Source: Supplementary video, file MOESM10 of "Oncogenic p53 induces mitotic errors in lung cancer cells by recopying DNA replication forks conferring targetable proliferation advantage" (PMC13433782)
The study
The authors ask how mutant, oncogenic p53 affects DNA replication, cell division and drug response in human lung cancer cells. They compare cells that keep their mutant p53 with matched p53-depleted cells, with or without inhibitors of the kinases Chk1 and ATM.

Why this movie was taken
It is the vehicle (DMSO) condition of the inhibitor series. The cells are H1975, a human lung cancer line with p53-R273H, carrying a control shRNA (shCT, mock-depleted, so mutant p53 remains). They stably express GFP-tagged histone H2B (green), which marks chromatin. Left: GFP alone on black. Right: the same field, GFP over a grey transmitted-light image. Cells were treated for 24 h; the figure legend gives 5 min per image (the methods also mention 3 min for some recordings). No clock or scale bar is seen in the frames supplied.

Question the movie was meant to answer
How do individual cells behave over time, in interphase and in any division, and what becomes of them, with vehicle alone?

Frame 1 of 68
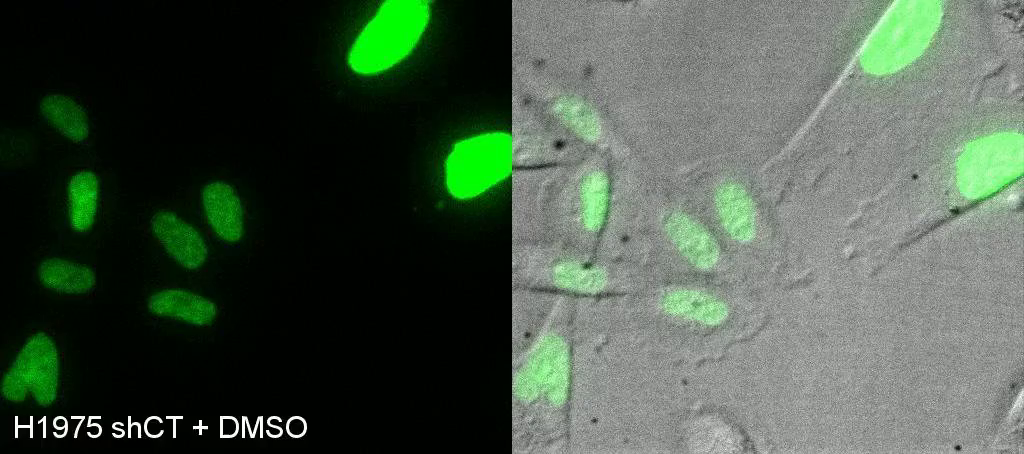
These H1975 lung cancer cells carry p53-R273H, a mutant known to lose most normal p53 binding to target genes, so the p53-p21 brake on the cell cycle is probably weak. Such cells lean on other checkpoints: ATM responds mainly to double-strand breaks, while Chk1, activated by stalled replication forks, restrains CDK activity until DNA is copied and repaired. With vehicle alone both kinases should remain available, so this movie sets the baseline for how mutant-p53 cells enter mitosis, segregate chromosomes and survive. At 5 min per image, 68 frames would cover about 5.6 h, only part of a cell cycle.

Every labelled cell is now in interphase. H2B-GFP fills smooth-edged, mostly oval nuclei with finely mottled, decondensed chromatin, and the cells lie flat and spread, with thin processes and ruffled margins; none shows a metaphase plate or fragmented chromatin. One nucleus is deeply notched, perhaps a lobed shape left by an earlier imperfect division, though mechanical folding or overlapping nuclei could look the same. Two neighbours have much larger, far brighter nuclei, which suggests high reporter expression and possibly extra DNA; saturation hides their chromatin texture and may exaggerate their size, so neither ploidy nor cell-cycle phase can be read from them.

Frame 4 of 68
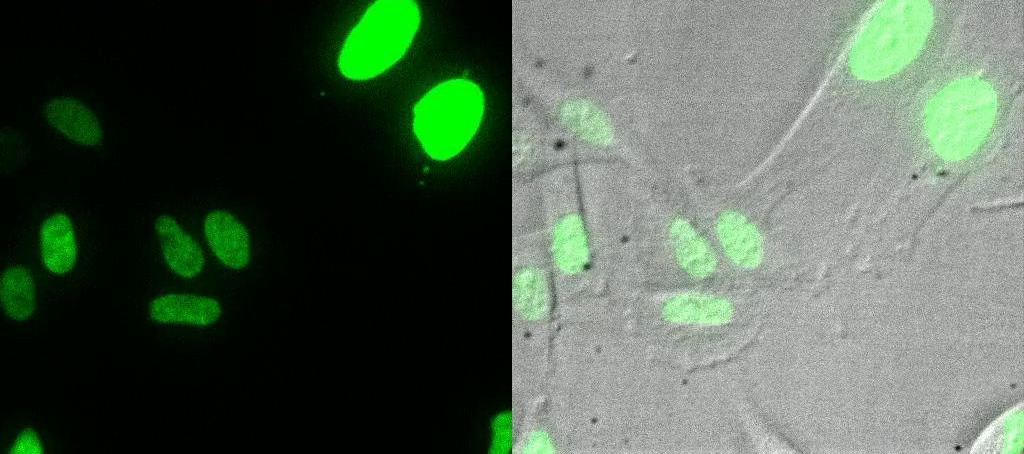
The cells stay in interphase but are actively migrating, so cortical actin and adhesion turnover, not the mitotic machinery, accounts for most of the change. The two left-hand neighbours travel in different directions, one turning its nucleus by about a right angle, and the notched nucleus is carried almost out of the field. One very bright nucleus moves inward and rotates while staying smooth-edged. In the central group, one oval nucleus becomes pear-shaped with a narrowed end, probably bent by cytoskeletal pull or crowding, although a bleb is possible.

Faint H2B-positive specks stay near the moving bright nucleus. They could be micronuclei from an earlier faulty division, but fluorescent debris or vesicles remain possible.

Displacements approach a nuclear length in three intervals, which would be fast at 5 min per image. My earlier 5.6 h estimate may therefore be too short; 68 frames over 24 h would mean about 21 min each.

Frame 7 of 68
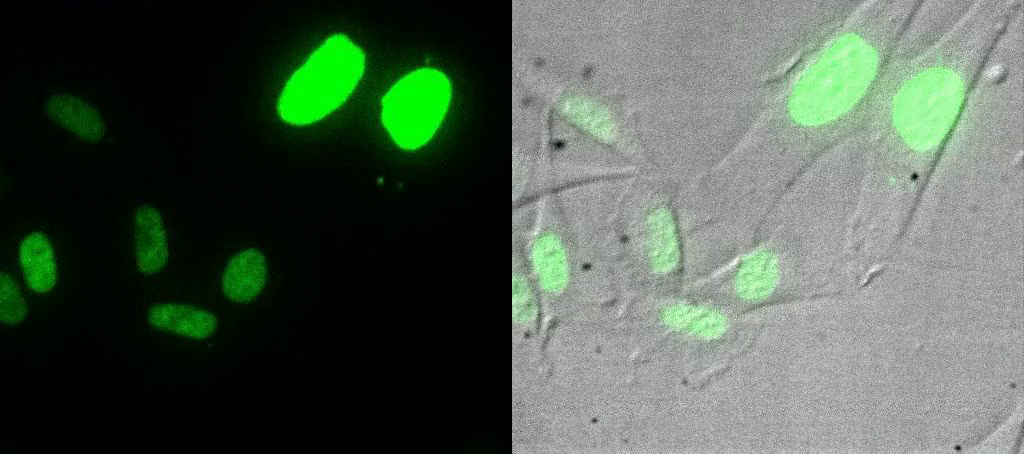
The cells remain in interphase, and migration is still reshaping the group. The two bright-nucleus cells advance together toward the central cells, their nuclei staying smooth-edged, while the central trio loosens. The right-hand member of the trio holds its place at first, then shifts and turns in the last interval, beside newly prominent cell edges. Traction or contact with a neighbour probably moved it. The stationary dark debris and nearly fixed upper-left nucleus argue against stage drift.

The pear-shaped nucleus regains an even, elongated outline, which favours reversible bending by cytoskeletal pull over a persistent bleb. Its chromatin stays finely mottled, with no sign of prophase condensation.

The H2B-positive specks below one bright nucleus travel with that cell but also change spacing, so they are probably in its cytoplasm. Their tiny size suits vesicles or chromatin fragments as well as micronuclei.

The cells at the lower border move out of view intact, so their fate is unknown rather than lost to death.

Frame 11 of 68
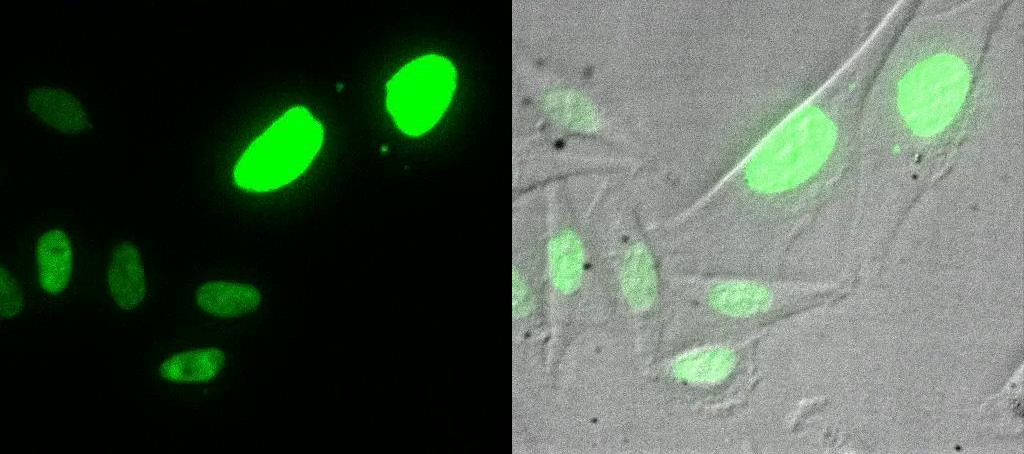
The cells remain in interphase, and the two bright-nucleus neighbours, which had advanced together, now part. One carries its nucleus about a nuclear length toward the central group in steady steps, while the other nearly stalls. As the moving cell advances, its flank straightens into a thick, refractile edge ending in a long tail, probably a margin under actomyosin tension, though an edge lifted from the substrate could look similar.

In the central group, the rightmost nucleus changes from rounded to elongated, lining up with its cell's long, straight process. This fits nuclear shape being set by cytoskeletal tension. The lowest cell moves away from it with a ruffled lamella ahead; dark gaps in its chromatin are probably nucleoli, not condensation.

The two H2B-positive specks below the stalled nucleus stay with that cell, while another lies between the separating nuclei. Being free of the nuclei favours cytoplasmic bodies, but does not distinguish vesicles from chromatin fragments.

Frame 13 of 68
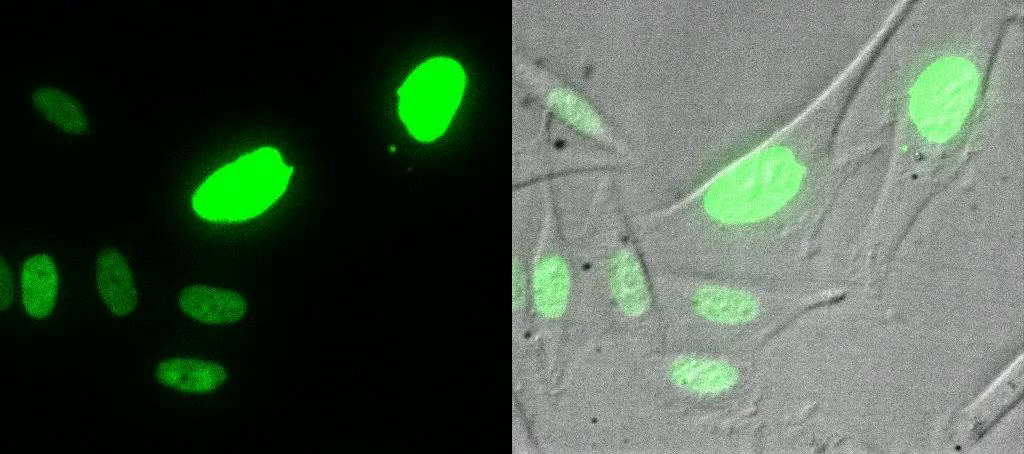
The cells remain in interphase and keep pulling apart. The bright nucleus advances further along its cell's taut margin, toward the central group. The H2B-positive speck that lay between the two bright nuclei apparently closes on the advancing nucleus's trailing side: it touches the edge at frame 12 and, by frame 13, only a small pointed projection remains there. It was therefore probably in this cell's cytoplasm, carried inward by dynein or cytoplasmic flow. A new nuclear bleb is possible, and saturation hides whether speck and nucleus fuse or simply overlap. The specks below the other bright nucleus still accompany that cell.

The rightmost central cell's long process goes from straight to curved with a blunt tip as the neighbouring cell's edge moves away, suggesting lost contact and relaxed tension. Its nucleus stays elongated, so the process alone probably does not set its shape.

The upper-left cell becomes spindly and its nucleus narrows with it, without chromosome condensation, suggesting cytoskeletal reshaping rather than mitotic entry.

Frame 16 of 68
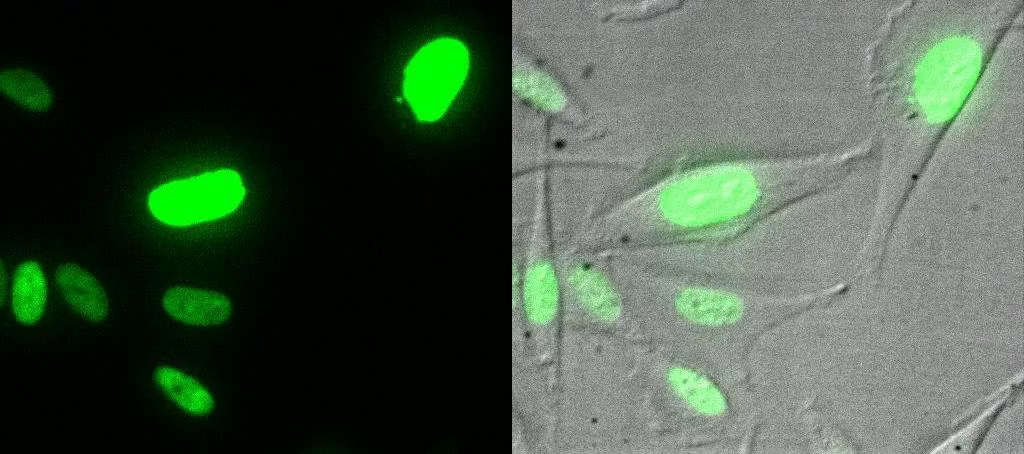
The bright central cell releases its rear and changes from a broad sheet to a spindle. Its taut margin stays extended through frame 14, withdraws by frame 15, and by frame 16 only a tapered tail points back to the other bright cell. This recoil supports the earlier idea of actomyosin tension, probably released as rear adhesions gave way. The nucleus slims mainly in the last interval as the cell body narrows, which fits lateral squeezing rather than condensation, though saturation hides its chromatin. Its pointed projection is gone by frame 14, arguing against a lasting bleb; a slight unevenness of the contour remains.

The other bright cell spreads a ruffled lamella into the vacated space, perhaps freed from contact inhibition. Its H2B-positive speck comes to lie against the nucleus, still unresolved as micronucleus or vesicle.

The lowest cell drifts toward its central neighbour, then reverses and turns, its nucleus narrower and brighter but with dark nucleoli intact. No cell has entered mitosis or is dying.

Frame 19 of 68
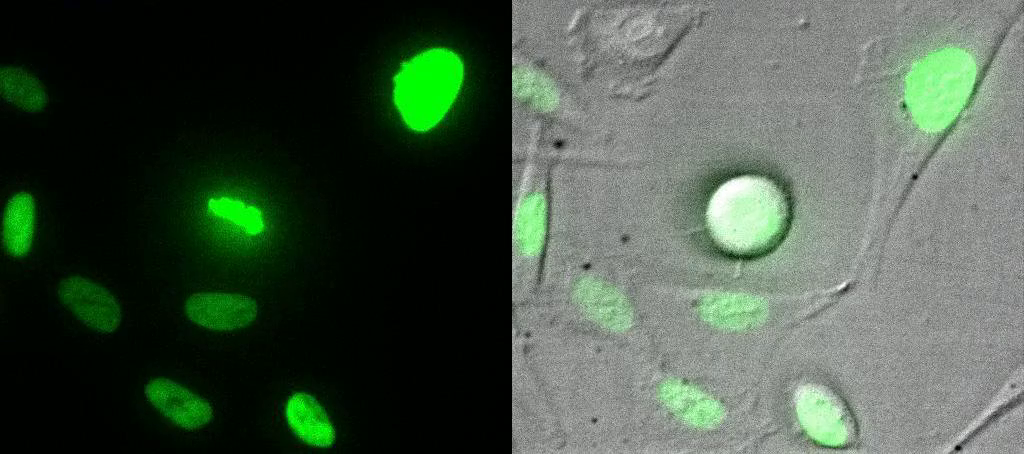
The bright central cell has entered mitosis and gathered its chromosomes at the spindle equator, showing that this mutant-p53 cell passes the G2/M transition with vehicle alone. Between frames 16 and 17 the spread spindle-shaped cell becomes a sphere held by thin retraction fibres, and its smooth nucleus becomes two ragged, condensed masses. These look like anaphase, but a single plate follows in frame 18, without cleavage. They were therefore probably prometaphase chromosomes flanking the forming spindle, perhaps a ring seen from the side. Kinetochore capture and congression would then make the plate, which is straighter and tilted by frame 19. No separate chromosome is evident, though glare could hide one.

I must qualify frame 16: saturation could have hidden prophase, and the tail retraction may have been premitotic de-adhesion. Such complete rounding in one interval again suggests more than 5 min per image.

A labelled cell entering from the lower border is compact and partly rounded. Its mottled nucleus leaves early mitosis possible but unproven.

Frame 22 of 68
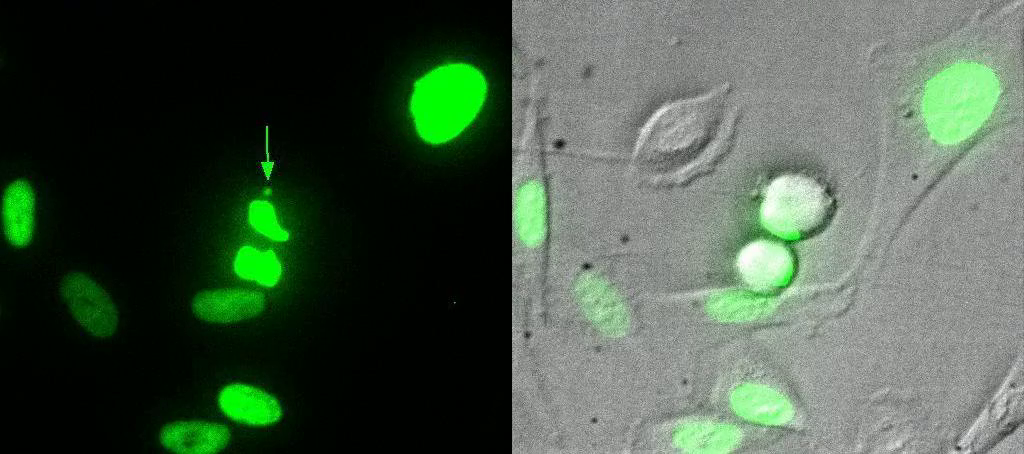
The bright mitotic cell has passed from metaphase through chromosome separation and cytokinesis, so this mutant-p53 cell satisfied the spindle checkpoint with vehicle alone. Its plate holds through frame 20, then becomes a broad, blocky mass by frame 21, probably early anaphase with unresolved sister sets, though a tilted plate could look similar. By frame 22 two chromatin masses lie in two rounded daughters, consistent with cohesin cleavage, spindle pulling and actomyosin-ring constriction; abscission cannot be judged.

Segregation may be imperfect. A small H2B-positive speck, marked by the authors' arrow, lies outside the upper mass, on the side away from its sister. That favours an unaligned polar chromosome or fragment over a midzone laggard, but it could be the cytoplasmic speck this cell took in earlier. The upper mass also has a drawn-out end, but no bridge is visible.

The compact lower cell flattens with a smooth, oval nucleus, so my suggestion of early mitosis now looks wrong; it was probably respreading.

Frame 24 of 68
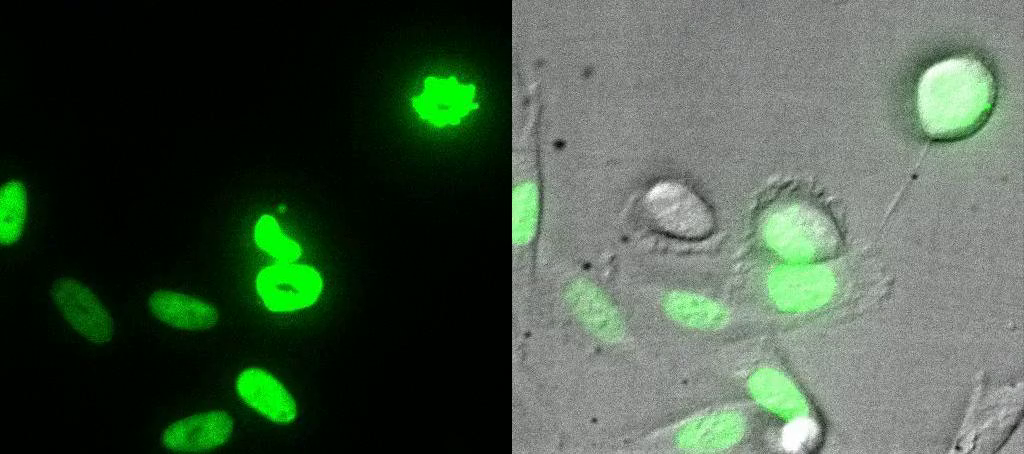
The second bright-nucleus cell enters mitosis with vehicle alone, while the first division's daughters return to interphase. Its nucleus is still smooth and its body spread at frame 23. By frame 24 it is a sphere with a thin retraction fibre, and its condensed chromosomes radiate around a dark centre. This is probably a prometaphase rosette seen along the spindle axis, with chromosome arms pushed outward and alignment unfinished.

The lower daughter respreads first, by frame 23; the upper follows a frame later with a ruffled lamella, as mitotic rounding tension relaxes. The lower nucleus enlarges and shows a central gap, perhaps a doughnut shape left by chromatin re-enveloped around the former spindle pole, though a fold is possible. The upper stays narrow and bent; its apparent contact with its sister follows a clear gap, favouring close approach over a bridge.

The speck stays separate beside the upper nucleus, consistent with a micronucleus but still not proving missegregation. An unlabelled cell nearby compacts, perhaps retracting or entering mitosis.

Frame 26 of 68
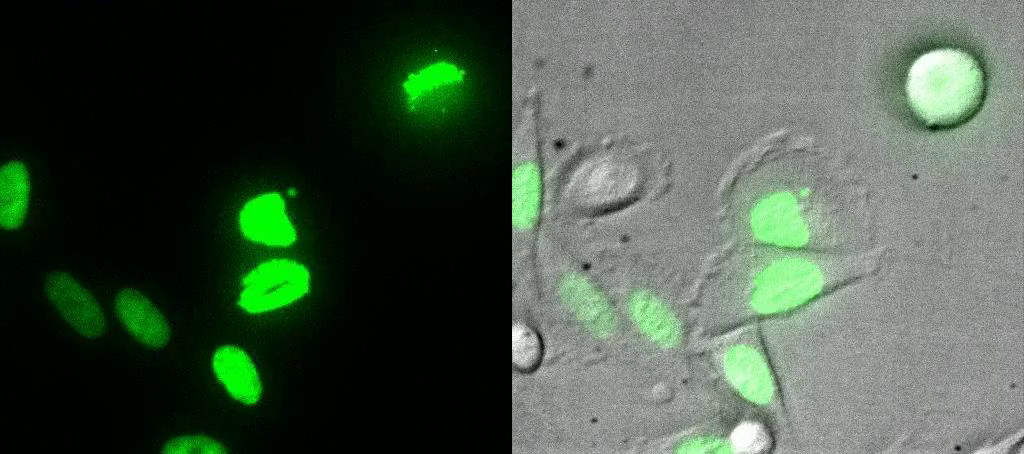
The second bright-nucleus cell is aligning its chromosomes. The rosette becomes an edge-on plate by frame 25 and a longer, slightly curved one by frame 26, as expected when kinetochore-microtubule attachment and motors bring chromosomes to the equator. The retraction fibre shortens and then disappears, leaving the cell almost perfectly round. At frame 26 two tiny H2B-positive specks lie off one face of the plate, one of them close to its end. They could be unaligned chromosomes or fragments, but this cell carried cytoplasmic specks before mitosis, so they do not prove a congression defect.

The daughters keep spreading, and the upper nucleus swells from a bent rod into a broad, notched body, consistent with nuclear import and chromatin decondensation. A clear gap between the nuclei further weakens the bridge idea. The lower nucleus briefly bears a spur and keeps its slit, ending with a ragged margin, so it is misshapen. The arrowed speck persists outside the upper nucleus, still probably a micronucleus.

The compact unlabelled cell respreads undivided, so its rounding was probably temporary retraction, not mitotic entry.

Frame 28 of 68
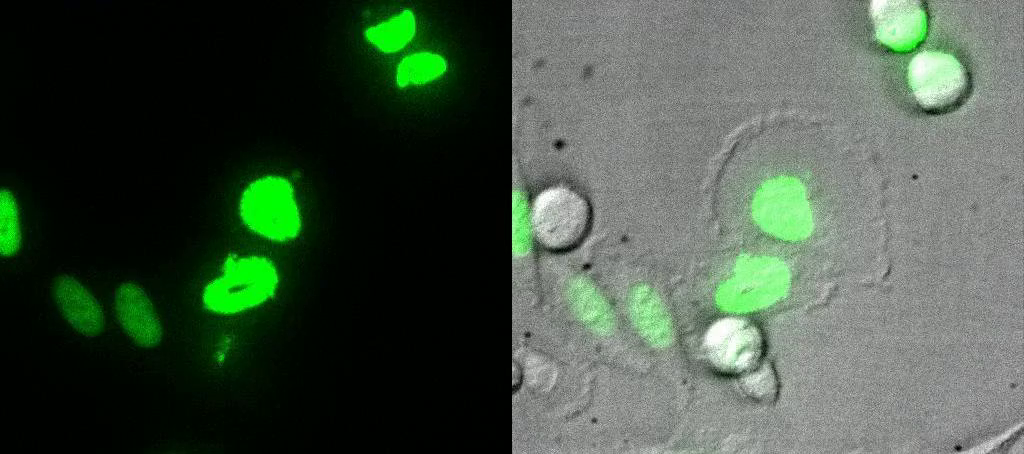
The second bright-nucleus cell divides despite visibly imperfect segregation. By frame 27 its chromatin is pulled into two masses while several thin H2B-positive threads still span the gap, as the authors' arrow indicates, and a cleavage furrow already pinches the cell. These are probably anaphase bridges of under-replicated, catenated or fused DNA, although stretched lagging chromosomes could contribute. A small H2B-positive speck also lies free at the side of the separating masses, and by frame 28 a fainter one sits outside the upper daughter's mass. This may be a detached chromosome or fragment, or one of the specks carried in before mitosis. By frame 28 two rounded daughters have separated and no thread remains visible, so the bridges were probably resolved or broken; strands too thin for H2B to show could persist. Vehicle alone therefore permits such errors, but linking them to mutant p53 needs the depleted comparison.

The labelled cell below the first daughters rounds abruptly, and its smooth nucleus becomes a clumped, C-shaped cluster, then faint specks. Prometaphase chromosomes leaving focus are plausible, but death is not excluded.

The left unlabelled cell rounds fully, reopening possible mitotic entry. The first division's lower daughter keeps its slit and regains a protrusion, while its sister's arrowed speck dims, perhaps moving out of focus.

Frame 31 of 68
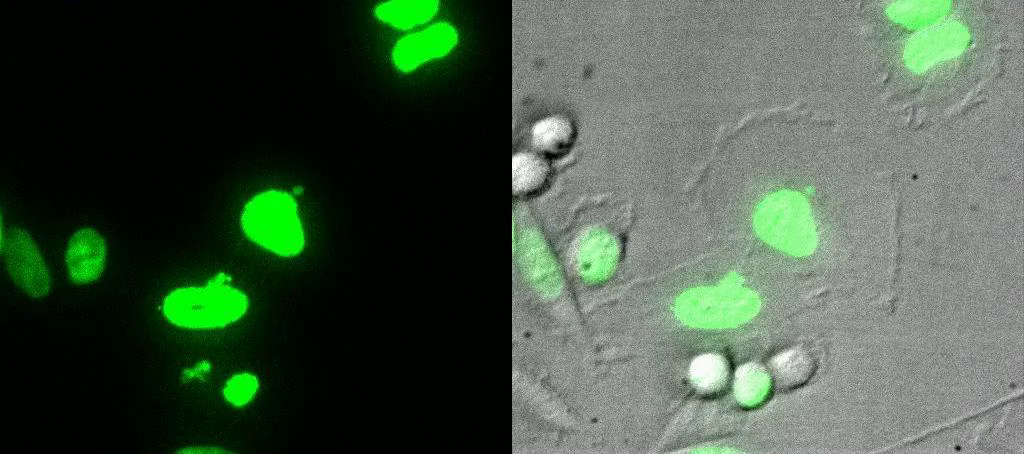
The labelled cell below the first daughters was in mitosis, not dying: it stays rounded through frame 29 and is two rounded daughters by frame 30. Its segregation looks faulty. At frame 30 one daughter's condensed mass trails thin H2B-positive spikes, marked by the authors' arrow, probably lagging arms or a recoiled bridge; by frame 31 that mass is compact and rounded. The sister shows only faint, scattered clumps, so it may have received little or fragmented chromatin, but most could lie out of focus.

The left unlabelled cell also divides by frame 30, confirming mitotic entry.

The second bright cell's daughters respread with ruffled lamellae and their nuclei swell, the lower one waisted. Among the first daughters, the upper nucleus keeps its separate speck, strengthening the micronucleus reading. The lower keeps its slit, and its protrusion becomes a knobbly bud, perhaps chromatin herniating through a weak envelope or a trapped lagging fragment.

One dim neighbour compacts as its nucleus rounds and coarsens; migration or prophase could explain this.

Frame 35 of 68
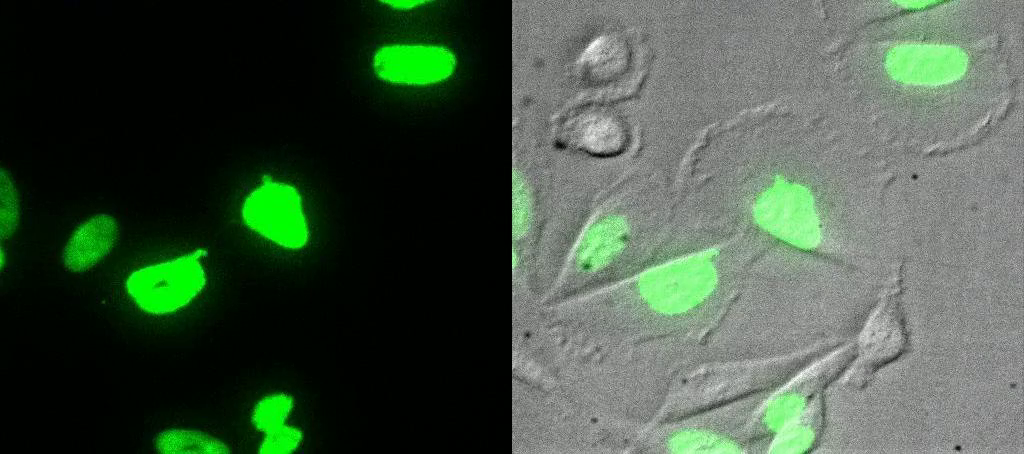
The newly divided cells are rebuilding interphase, and the picture of their segregation errors changes. Below the first daughters, both labelled daughters show bright, comparable chromatin masses from frame 32, so the faint clumps of frame 31 were probably mostly out of focus; my suggestion that one sister received little chromatin now looks wrong. They flatten while their nuclei stay close or touching. At frame 33 the authors' arrow points to the gap, where one nucleus bears a small point, perhaps a bridge remnant, but no thread is resolved.

In the first pair, the lower nucleus's bud narrows into a stalk facing its sister, and a barely visible streak between them reopens the bridge idea. By frame 35 the bud lies along a taut cell edge, so cytoskeletal tension could also draw it out. The sister's speck now touches its nucleus, so a bud is possible as well as a micronucleus.

The second pair's lower nucleus loses its waist, and the left unlabelled daughters respread. The dim neighbour elongates with mottled chromatin, arguing against prophase.

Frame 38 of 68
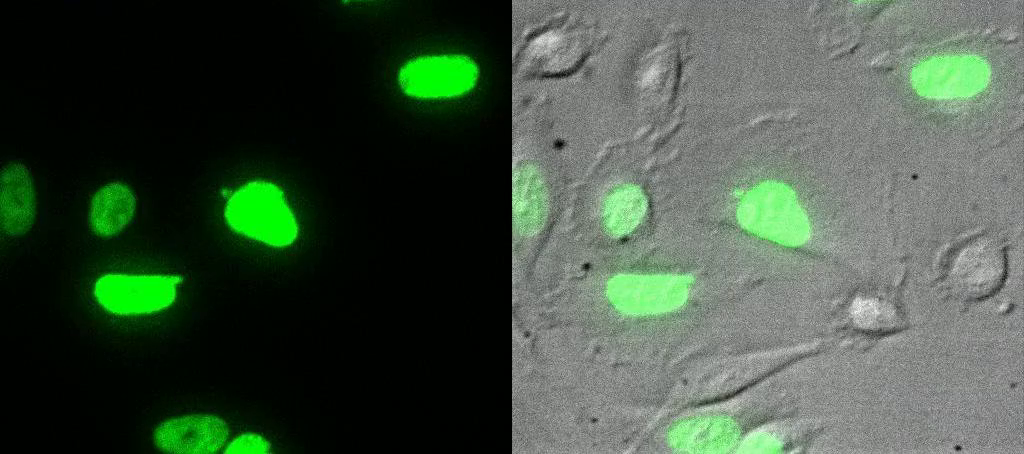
The first division's daughters stay in interphase, and their nuclei are remodelling rather than being eliminated. The lower nucleus's slit narrows to a faint pit by frame 37, probably as chromatin decondenses and the nucleus swells, though saturation could hide a remaining gap. Its bud shortens to a corner continuing a straightened nuclear side. That side follows the taut cell edge through frame 37, favouring cytoskeletal shaping, but the bud could still contain a bridge remnant. No thread joins the sisters.

The upper nucleus's speck resolves by frame 38 into a dimmer round body almost separate from the nucleus, strengthening the micronucleus reading over a bud, although a thin neck may persist.

The second pair's visible nucleus stays smooth, so its anaphase bridges left no obvious deformity there; its sister moves out of view. The left unlabelled daughters spread and migrate apart. An unlabelled cell to the right retracts and rounds by frame 37, then turns angular, so mitosis is unproven. The lower labelled pair slides down to the border of the field with smooth nuclei, and at frame 38 part of one is still visible, so this pair is leaving by migration, not death.

